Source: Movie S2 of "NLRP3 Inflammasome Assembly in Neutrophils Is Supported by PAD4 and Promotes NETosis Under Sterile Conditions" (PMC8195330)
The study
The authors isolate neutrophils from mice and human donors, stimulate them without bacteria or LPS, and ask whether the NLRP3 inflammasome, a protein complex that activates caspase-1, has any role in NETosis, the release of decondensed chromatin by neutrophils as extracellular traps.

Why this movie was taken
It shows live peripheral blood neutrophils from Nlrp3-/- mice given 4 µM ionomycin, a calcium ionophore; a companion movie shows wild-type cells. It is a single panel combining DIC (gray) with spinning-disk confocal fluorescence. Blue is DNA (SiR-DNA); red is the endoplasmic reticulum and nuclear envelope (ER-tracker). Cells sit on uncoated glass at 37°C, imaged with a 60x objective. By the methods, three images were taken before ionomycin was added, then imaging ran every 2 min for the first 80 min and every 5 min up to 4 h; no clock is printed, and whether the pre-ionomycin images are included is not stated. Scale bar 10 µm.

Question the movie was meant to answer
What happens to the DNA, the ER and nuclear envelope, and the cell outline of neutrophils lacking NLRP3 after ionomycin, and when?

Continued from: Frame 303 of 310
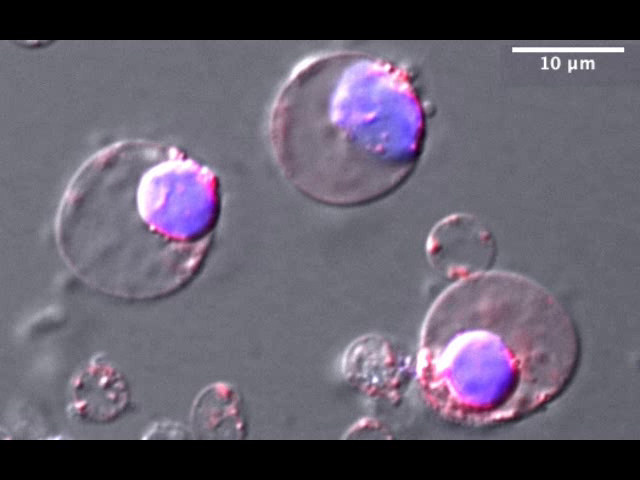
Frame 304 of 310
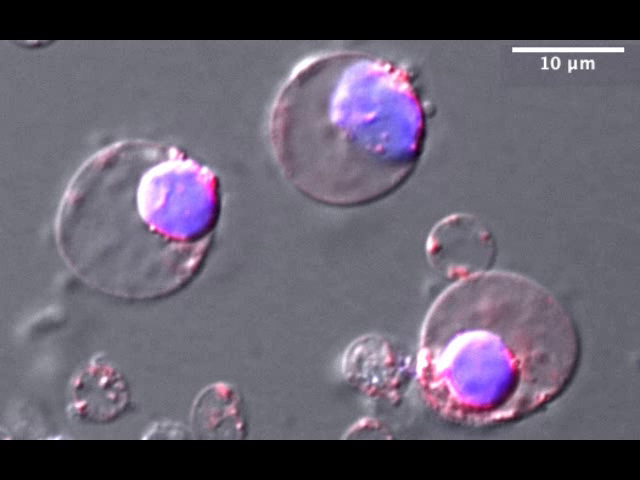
The swollen state holds, with no visible change in any of the three cells. The margins stay round, the left and lower nuclei remain closed, and the upper cell's SiR-DNA mass is still confined between its ER-tracker puncta and the plasma membrane. No NET has formed. This step adds no evidence for a lasting plateau, because the movie holds each image for about four frames and these two frames show the same moment.

The body resting against the lower cell is a clear sphere about 6 µm across with ER-tracker puncta around its rim, and the granular body beside that cell carries similar puncta. Mature red cells have no ER, so these are more likely membrane-bound cell fragments, probably from other neutrophils, although ER-tracker can also label other membranes. The small SiR-DNA spot between the granular body and the lower cell stays compact, so it is not DNA spreading out of the cell.

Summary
Ionomycin admits calcium, which probably dismantles the actin cortex and remodels chromatin. The file holds about 70 images for roughly four frames each and ends in black, so times are estimates from placing those images on the stated schedule, with ionomycin just before frame 6. Within minutes (frames 6–19), membrane skirts bead and shed vesicles, ER-tracker breaks into puncta, and broad, flattened nuclei draw together, though the nuclei also rise out of focus until about frame 50. By about 25 min (frame 58), nuclei are compact bodies 6–7 µm wide, the left one still cleft, beside large vacuoles. A slow phase follows until roughly 1.5 h: chromatin evens out and the left nucleus then loses its last fold. Near 1.5–2 h (frames 191–204), the upper cell's DNA abruptly doubles its area to about 8 µm across, probably through partial envelope opening, while vacuoles vanish in the upper and left cells. All three cells then swell to about 13.5–14 µm, the lower one last and with ER-tracker spread through its cytoplasm, probably as water enters through leaky membranes. At the end (frame 304), two nuclei remain round, and the upper cell's DNA is still confined. No NET forms.

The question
The movie answers partly. Without NLRP3, neutrophils still shed vesicles and fragment their ER (frames 6–19), lose nuclear lobes (frame 58, the left cell by 195), and round and swell as whole cells (frames 204–304). DNA becomes more even but stays inside every cell. Envelope opening is probable only in the upper cell (frame 191). Its later, well-bordered mass leaves a swollen or deformed nucleus possible, since ER-tracker is not specific for the envelope. Plasma membrane leakiness is inferred from swelling. In the companion wild-type movie, three cells take the same early steps. One abruptly doubles its DNA area at a similar time, fills its cell and spreads DNA past its outline; a second fills with DNA but does not release it, and a third keeps a compact nucleus. One release in three against none in three fits a block at or after envelope opening, but is far too few cells to show that NLRP3 loss delays or prevents NETs.

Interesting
First, nuclei lag behind the cells. During the fast swelling (frames 195–225) the left and upper cells widen by about 13–20% while the left and lower nuclei gain about 2–4%; the nuclei then widen slowly, the lower one from 6.3 to 6.7 µm by the end. A surviving lamina or insufficiently loosened chromatin may resist expansion. I am fairly confident of the lag in width, not the cause. Three-dimensional volumes with lamin B1 and citrullinated-histone imaging, with and without PAD4 inhibition, would test it.

Second, vacuoles vanish before most whole-cell swelling in the left and upper cells, although the left cell gained about 1 µm while its vacuole walls were fading. Their rupture could release solutes or enzymes, or plasma membrane leakage could come first and dilute both. The order is fairly clear in the upper cell, less so in the left, and the cause is uncertain. Vacuole-membrane markers, an impermeant dye and osmotic protectants such as dextran could separate these.

Third, the upper cell's DNA doubles its area in one image, then stalls near 40–44 µm² between ER-tracker puncta and the plasma membrane, whereas the wild-type cell that begins the same way goes on to about 170 µm². In other work chromatin swells until it reaches the plasma membrane and ruptures it (PMC6138659). Envelope remnants or incompletely loosened chromatin may stop it here. This is one cell against one, so confidence is low. A nuclear-targeted fluorescent protein would report envelope opening, and many matched wild-type and Nlrp3-/- cells would show whether stalling depends on genotype.

